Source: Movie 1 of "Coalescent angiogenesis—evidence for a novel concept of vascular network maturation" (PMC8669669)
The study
The authors grow chicken embryos out of the shell in dishes and use intravital microscopy to follow how blood vessels and the capillary mesh of the chorioallantoic membrane (CAM), the embryo's respiratory organ, change over up to 33 h. Imaging is at Hamburger-Hamilton stage 36 (embryonic day 11).

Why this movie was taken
It is a representative overview of the CAM network in an untreated embryo. It is one short recording, not the long time series. Single panel, transmitted bright-field light, no stain or fluorescent marker; contrast comes from light absorbed by haemoglobin in red blood cells. The network contains arterial and venous trees and capillaries, but nothing is labelled in the frames. Overview videos in the paper were about 10 s at 50 frames per second with a 2.5x objective, field about 7385 × 4154 µm; that these exact values apply to this file is likely but not stated. No clock or scale bar.

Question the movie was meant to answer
What can be seen of the vessel layout and of blood movement in the living CAM at overview magnification?

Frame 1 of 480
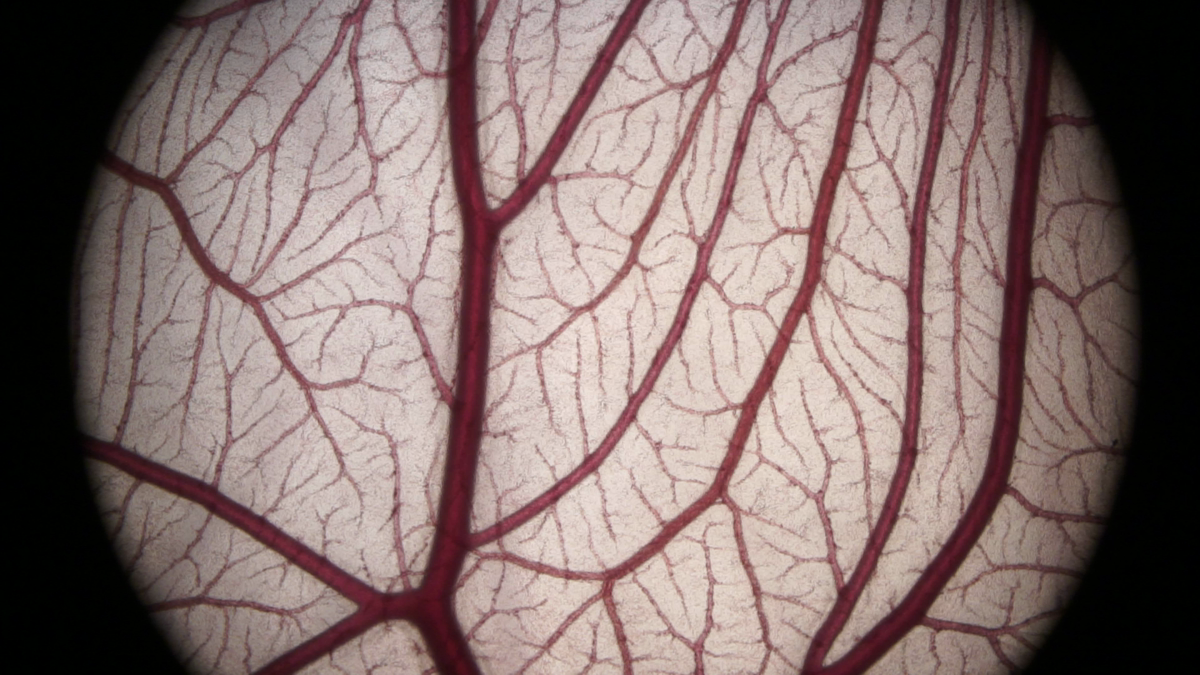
The chorioallantoic membrane is the embryo's lung: allantoic arteries bring oxygen-poor blood from the embryo, a thin capillary sheet beneath the chorionic epithelium exchanges gas with the air, and veins return oxygenated blood. The embryonic heart drives this circuit. The recording lasts perhaps ten seconds, so it can probe vessel layout and blood movement, but not growth or remodelling, which take hours.

At embryonic day 11 the membrane already has a clear hierarchy. Wide trunks divide into progressively finer branches, and the twigs of neighbouring trees interdigitate and end in the pale territory between them. Those endings are probably not blind; they likely feed or drain the capillary mesh, which shows here only as fine mottling because its thin layer of red cells absorbs little light. This arrangement would keep every patch of exchange surface close to both supply and drainage.

Haemoglobin fills the trunks and branches continuously, with no obvious bleeding or empty segments, consistent with an intact, blood-filled bed. Neighbouring large vessels differ in tint, which may reflect oxygen saturation and so help separate arteries from veins, but vessel thickness and depth also affect absorption. Flow and its direction cannot be judged from one still; converging and diverging junctions look alike.

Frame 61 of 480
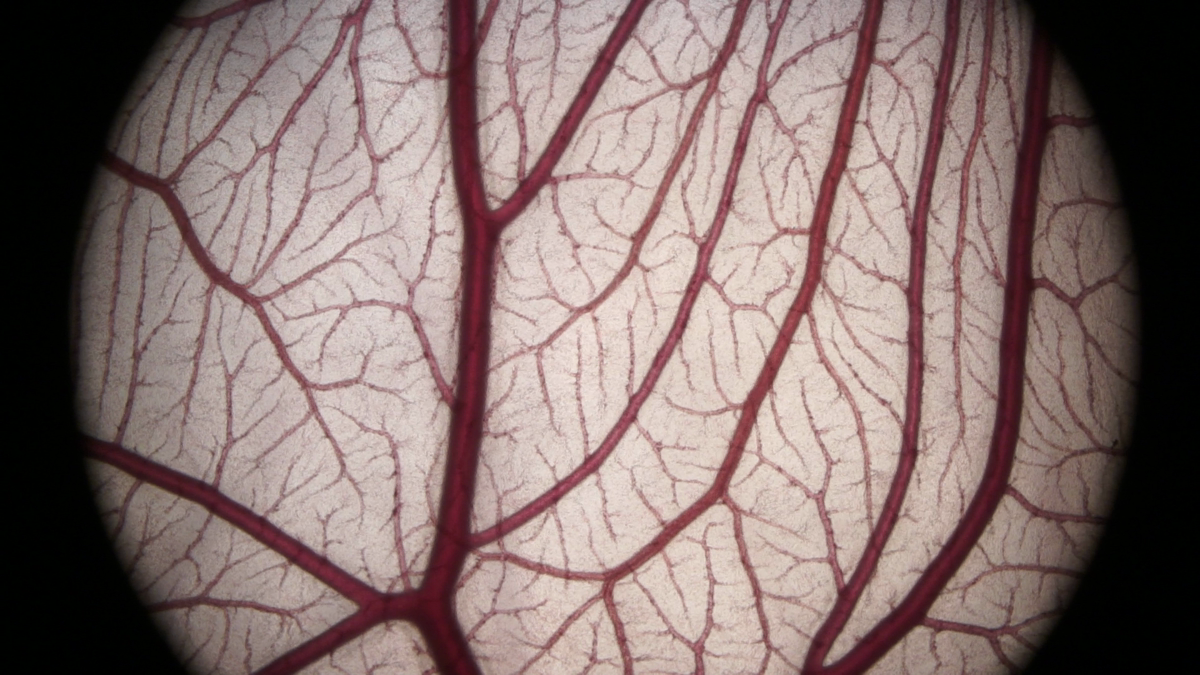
Blood is streaming through the membrane, and its direction separates the two trees. Over this interval, about 1.2 s at the usual 50 frames per second, faint clumps and gaps among the red cells travel steadily along the vessels. In the darker vessels they run from the thick end into the branches, at about 1.2 mm/s in a side branch of the central trunk and 1.9 mm/s in a darker trunk farther out. In the brighter vessels they run from the twigs toward the thick end, at about 1.3 to 2.0 mm/s. The darker vessels are therefore arteries and the brighter ones veins. The movement is easily missed between widely spaced frames, because densely packed cells leave only weak contrast.

The embryonic heart drives this stream in pulses. Blood speed rises and falls about every 19 frames, or 2.6 times per second at the usual rate, so about three beats pass here. Eggs at this age show 206–231 beats per minute, and cooling slows the heart (PMC6891743), so 156 per minute may mean a cool dish, or a frame rate above the usual one.

The architecture itself holds: every trunk, junction and twig persists, as expected when sprouting or pruning needs hours. The tint difference also persists, which excludes a brief passing wave of blood and fits arteries carrying less oxygen than veins.

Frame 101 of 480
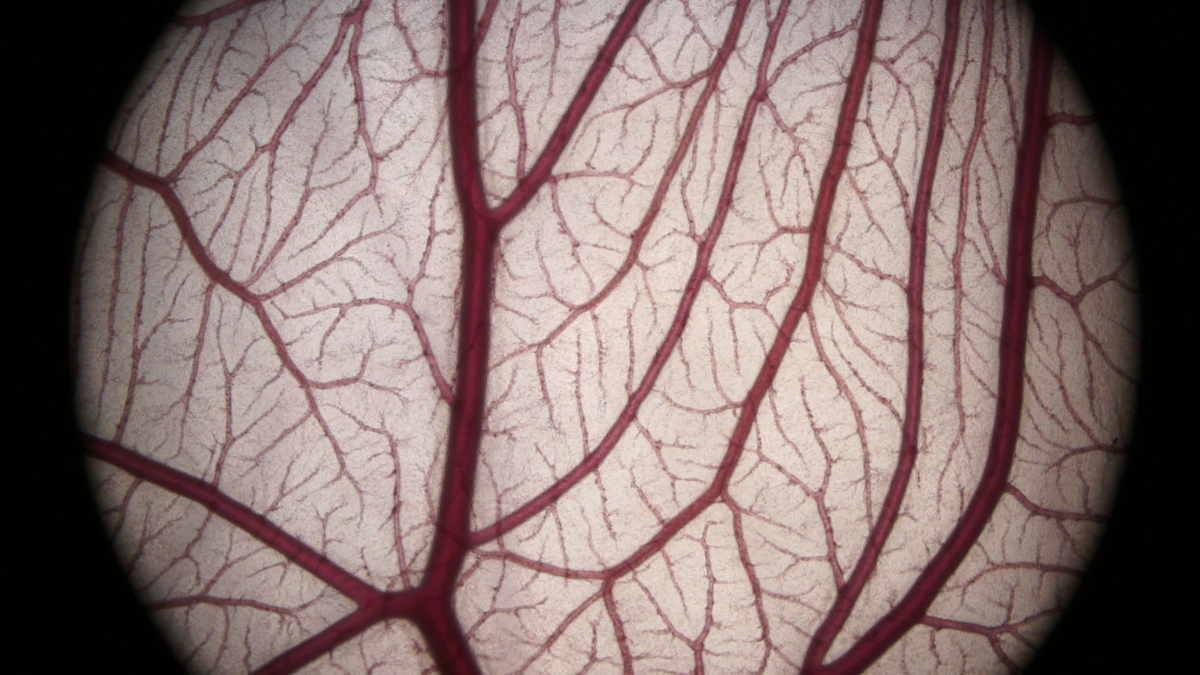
Blood keeps running outward in the darker arteries and back in the brighter veins over this interval, about two heartbeats, with no vessel emptying or leaking. The whole membrane meanwhile drifts by about 10 µm, a small passive movement of the sheet that does not disturb the flow.

Many of the dark beads along the fine twigs recur at the same places while red cells stream past them, so they are fixed structures rather than passing cells. They are probably short vessels seen nearly end-on: in other work on the CAM, optically dense spots along vessels were identified as vertical 'chimneys' rising to the capillary sheet (PMC6303259). A longer path through haemoglobin would make each one darker.

One brighter trunk runs beside a darker trunk of nearly equal calibre, about 100 µm each, and their side branches interleave. Thickness alone therefore cannot explain the tint. Blood leaves the field's twigs along the brighter trunk and is delivered along the darker one, so the tint fits oxygenated blood in the vein and oxygen-poor blood in the artery. In other work at the same stage, CAM arteries likewise look darker than veins (PMC4696805).

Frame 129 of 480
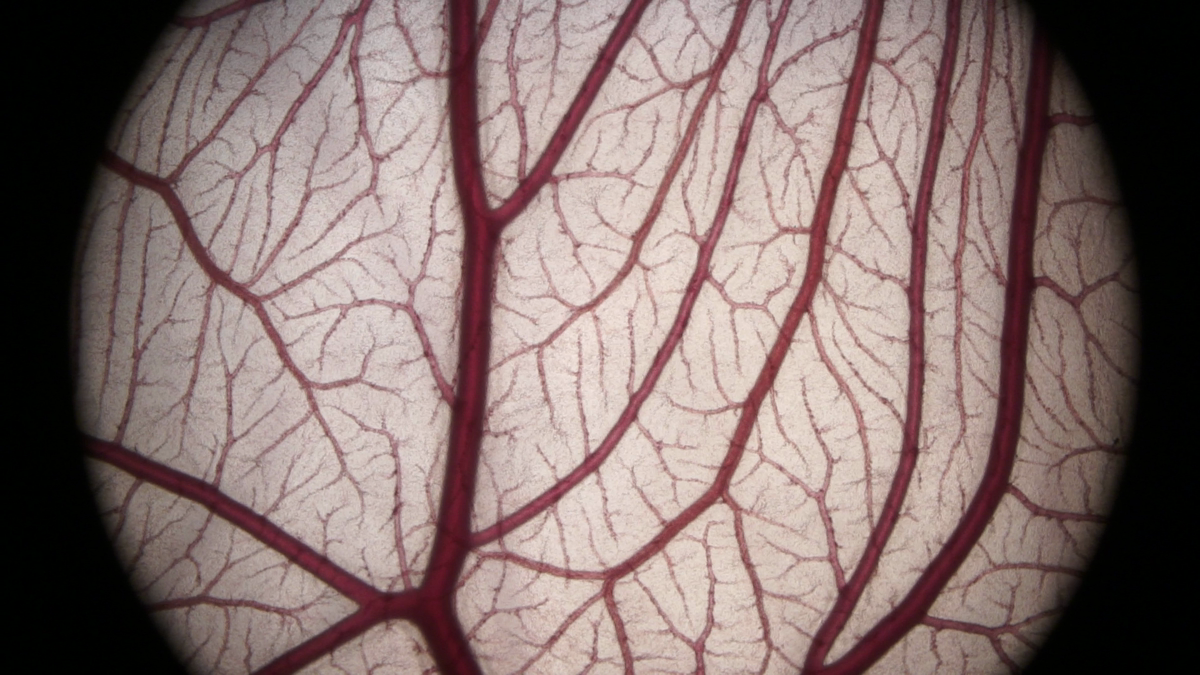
The arteries beat slightly with each heartbeat while blood streams through them. This interval, about half a second at the usual rate, spans about one and a half beats. The movement is invisible by eye, but the calibre of the large arterial trunk swells and recoils at the beat rhythm by only about 1%, roughly 2 µm on a vessel about 200 µm wide. The neighbouring vein of half that width changes less. In other work on CAM arteries, wall motion was also much clearer in the artery than in the vein (PMC4696805), as expected if the pressure pulse is partly spent before it reaches the venous side.

Blood speed reports the same pulse more plainly than the walls do. Venous blood runs at about 1.1 to 2.2 mm/s here without stopping, and a thin arterial branch carries about 0.5 mm/s toward its tip.

The beads along the twigs keep their places, which further supports fixed structures, probably short rising branches, over travelling red cells.

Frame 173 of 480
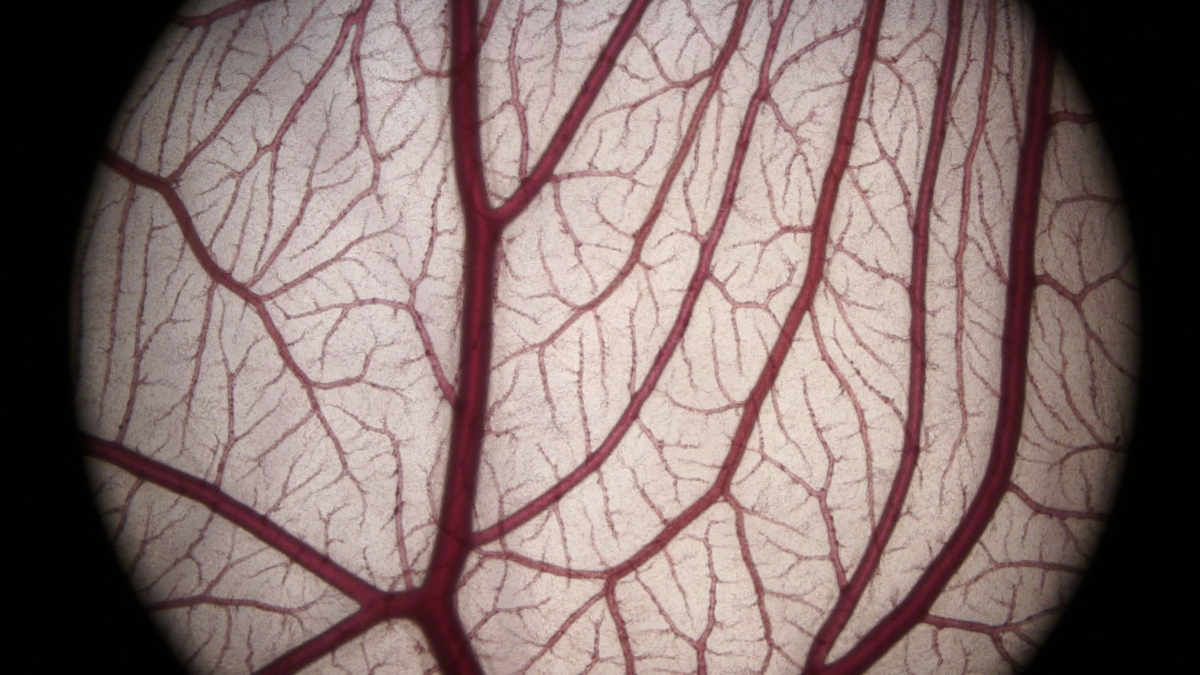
The circulation stays in steady flow over this interval, a little under a second and just over two beats at the usual rate. Blood keeps leaving through the brighter trunk beside its darker neighbour at about 2.1 mm/s and entering along the darker trunk in the opposite sense of the circuit, from thick end to thin. Every junction and twig persists, and the beads match their earlier positions, so nothing suggests a bolus of red cells arriving. The membrane as a whole slides by up to about 14 µm and keeps its shape, so a passive movement of the sheet accompanies the flow.

Brighter veins and darker arteries roughly alternate across the central field, with their side branches meeting in the tissue between them. Neighbouring trunks lie roughly 350 to 750 µm apart, and their branches much closer, so supply and drainage stay near each other and capillary paths stay short. Transit through the capillary sheet itself is not resolved. In the largest trunks the cells move too fast and are too densely packed for this short interval to give a speed.

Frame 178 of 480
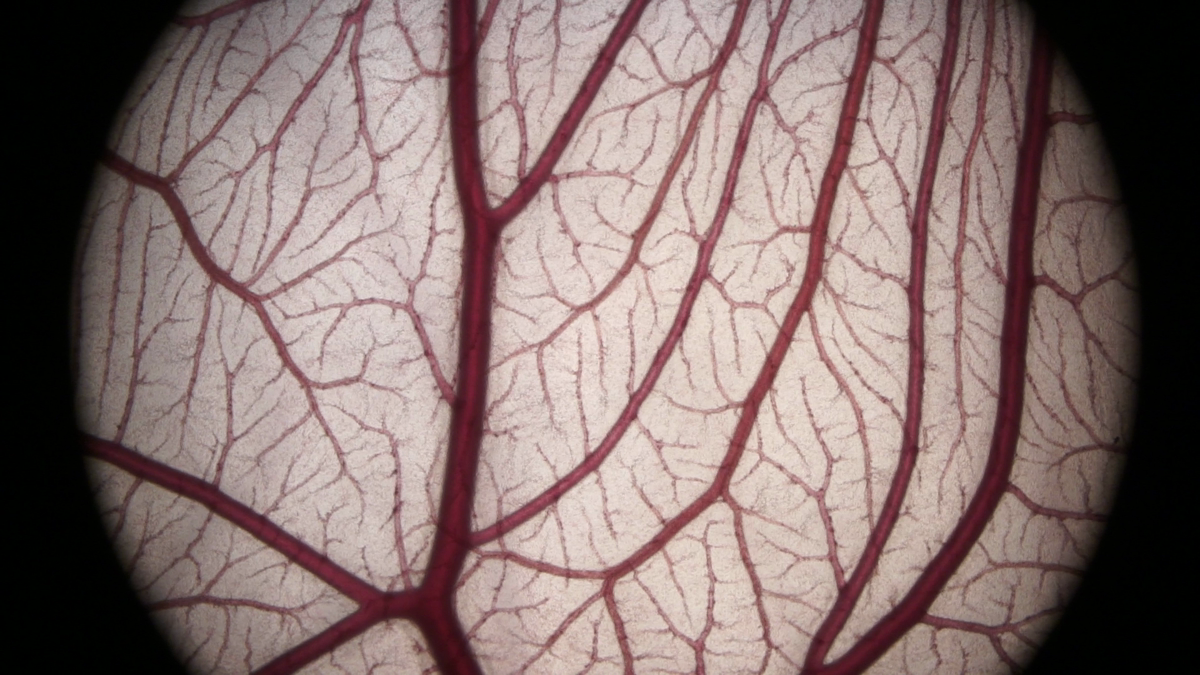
Blood advances visibly even within these five frames, about a tenth of a second at the usual rate and a quarter of a heartbeat. The red-cell pattern moves toward the thick end of the brighter vessels, at about 2 mm/s in the large vein and 1.1 mm/s in the slender one, and toward the tip of a thin arterial branch at about 0.85 mm/s. That arterial speed exceeds the 0.5 to 0.7 mm/s averaged over the preceding beats, so these frames probably catch a fast part of the pulse.

The membrane also slides sideways by about 8 µm in this tenth of a second. All vessels move in nearly the same direction, so this is a movement of the sheet, from the embryo or the dish, and not a change in any one vessel. No trunk visibly widens or narrows; the calibre pulse of about 1% is too small to see by eye over so short a step.

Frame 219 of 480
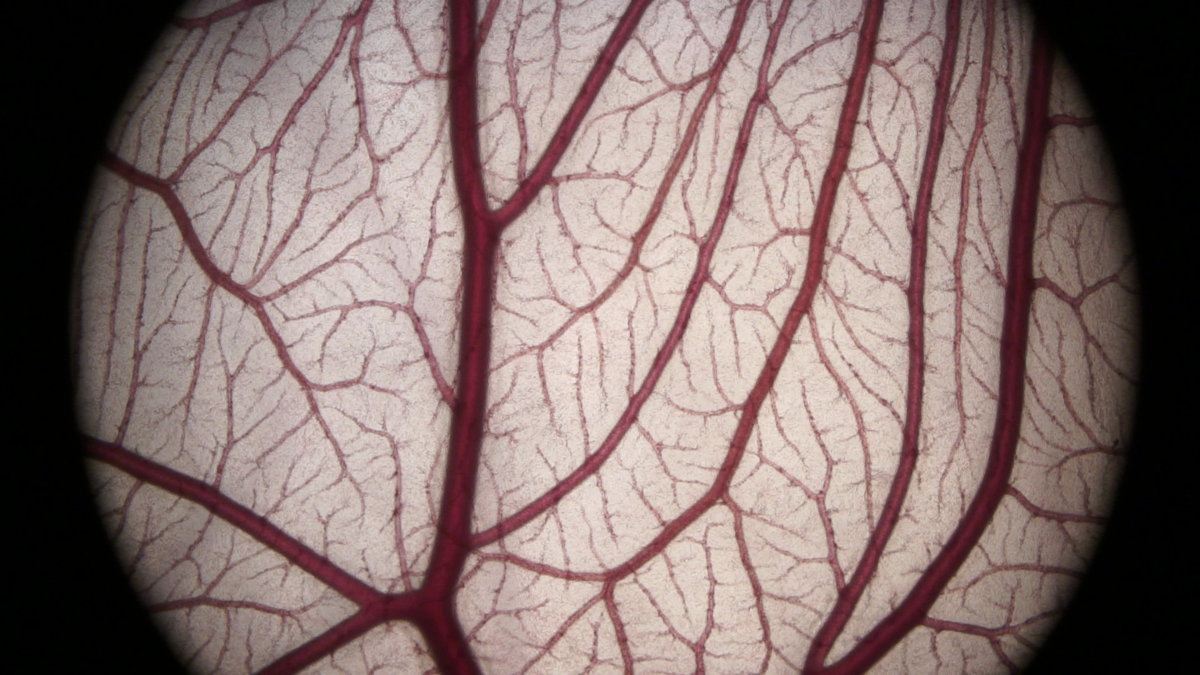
Blood runs the same way in neighbouring arteries and veins, because the two trees taper in opposite directions. Darker side vessels leave the large central trunk broadly and thin away from it, and blood runs outward along them. The brighter vessels between them thin toward that trunk, and blood runs along them away from it, toward their thick ends. Arteries flow toward thin ends and veins toward thick ends, so opposed tapers give parallel streams, here about 1.2 mm/s in the arterial branch and 1.8 mm/s in the nearest vein.

This arrangement means that each stretch of capillary sheet lies between a feeder and a drain at every distance from the trunk. It also confirms that the brighter vessels are the far ends of a separate tree, not branches of the central trunk.

Over this interval, about 0.8 s and two beats at the usual rate, calibres hold and flow continues. The whole membrane drifts by about 14 µm, keeping its layout.

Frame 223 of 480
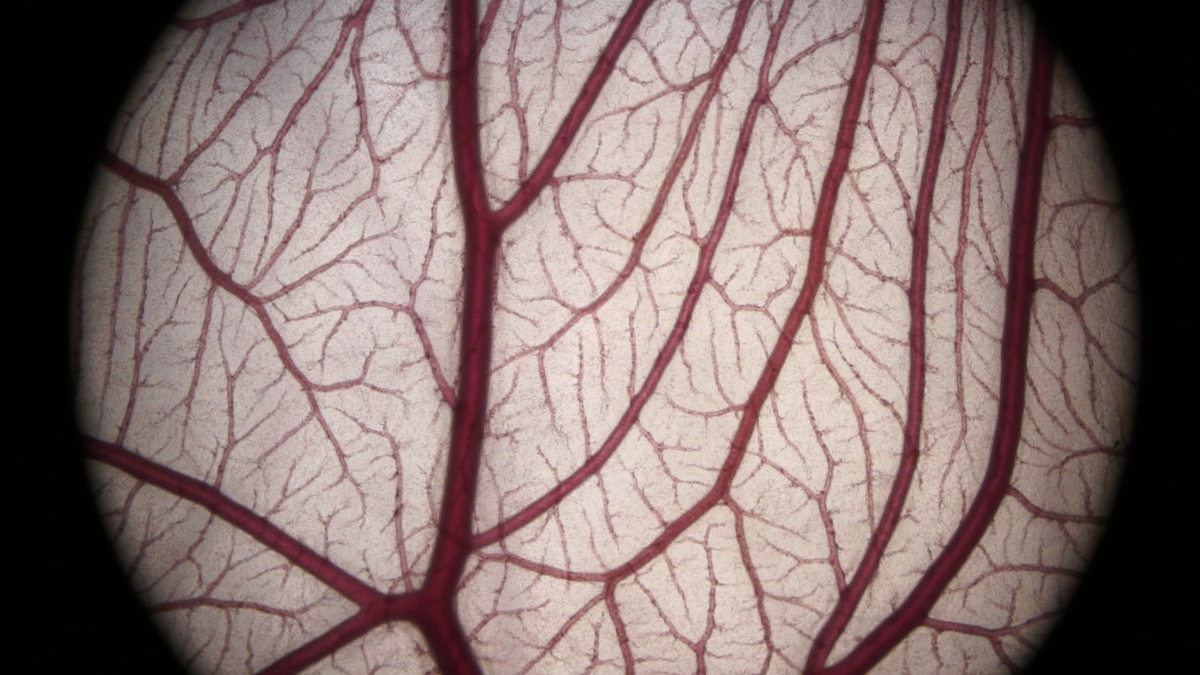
A venous side branch collects blood beside an artery. A slender branch of a brighter trunk tapers until it reaches the edge of the neighbouring darker trunk, and in these four frames, about 0.08 s at the usual rate, its red cells move away from the artery and toward the brighter trunk at about 1 mm/s. The artery's own twigs extend back into the territory between.

A true junction at the tip would let arterial blood bypass the exchange sheet. The branch's taper argues against that as its main source: it widens toward its trunk while its blood does not slow, so it must gather more blood along its length than enters at the tip. It therefore most likely drains capillaries beside the artery. A small connection at the tip cannot be excluded, because a flat transmitted-light view does not separate depths.

The membrane itself slides by about 6 µm over this step, and trunk calibres and junctions hold.

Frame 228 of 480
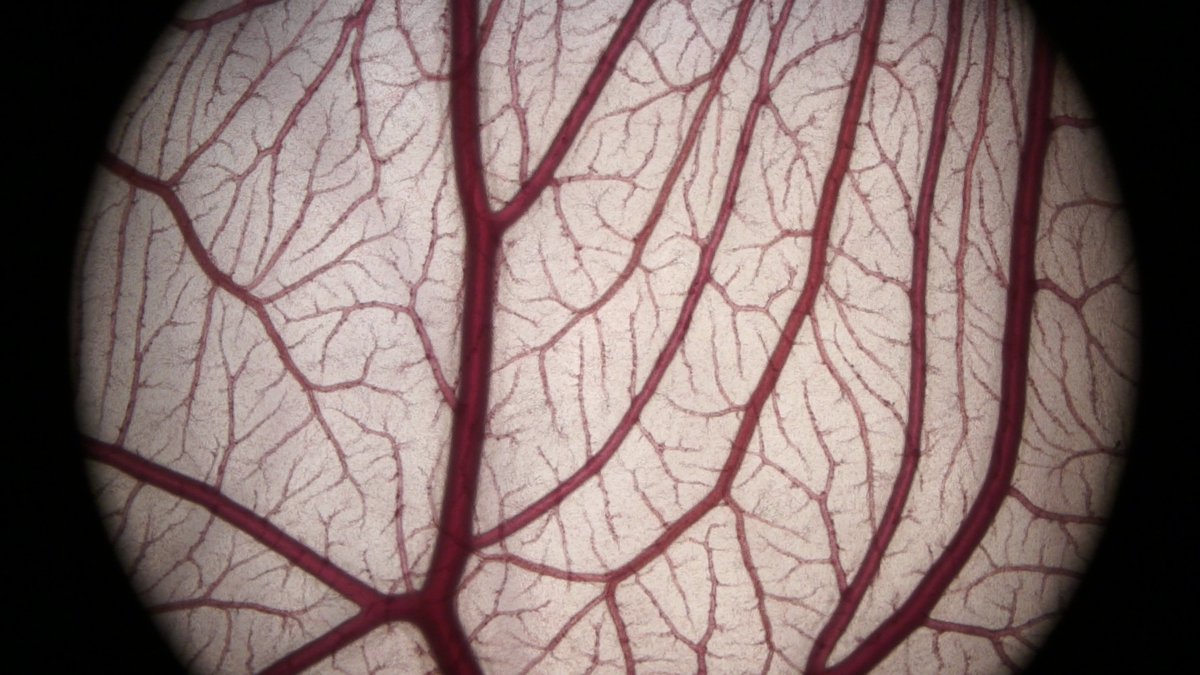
Two thin branches of similar calibre carry blood in opposite senses of the circuit. Between a brighter trunk and its darker neighbour, the branch of the brighter trunk drains toward that trunk at about 1.2 mm/s in these five frames, while the branch of the darker trunk carries blood away from its trunk toward its tip at about 0.6 mm/s. The brighter tree is therefore venous and the darker one arterial, independent of tint.

Tint agrees, but weakly at this size. The thin venous branch is only slightly lighter than the arterial one of the same absorption, and the two overlap, so tint alone would not have settled the question here. A difference in haemoglobin oxygenation remains its likely cause in the larger trunks, with depth as a possible contributor.

The interval is about 0.1 s at the usual rate, a quarter of a beat. The membrane drifts a further 5 µm or so without any vessel visibly changing calibre.

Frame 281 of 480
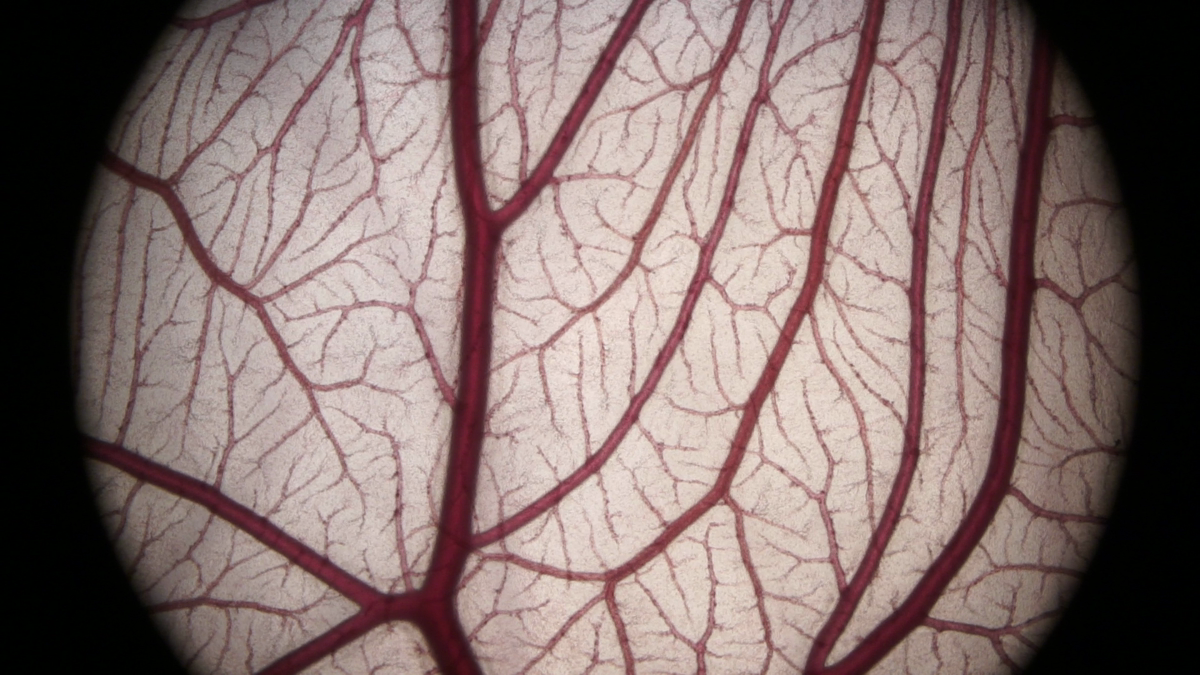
Arterial twigs carry many more distinct beads than venous twigs while blood keeps streaming through both. Twigs of the darker tree, in which blood runs outward, show sharp dark beads that stay in place; along such twigs absorption is typically about twice as uneven as along the longer, smoother side branches of the brighter trunk. In other work on the CAM, such dense spots are vertical 'chimneys' spaced along arterioles and not along veins, and blood rises through them to the capillary sheet (PMC6303259). The arterial side therefore probably feeds the sheet through many short, steep feeders along its length, while the veins collect mainly from in-plane twigs.

The large vein runs at about 2.0 mm/s and the thin arterial branch at about 0.5 mm/s over this interval, about 1.1 s and nearly three beats at the usual rate. That is unchanged from before, so the bed is in steady pulsatile flow. No trunk changes calibre by an amount that can be seen by eye.

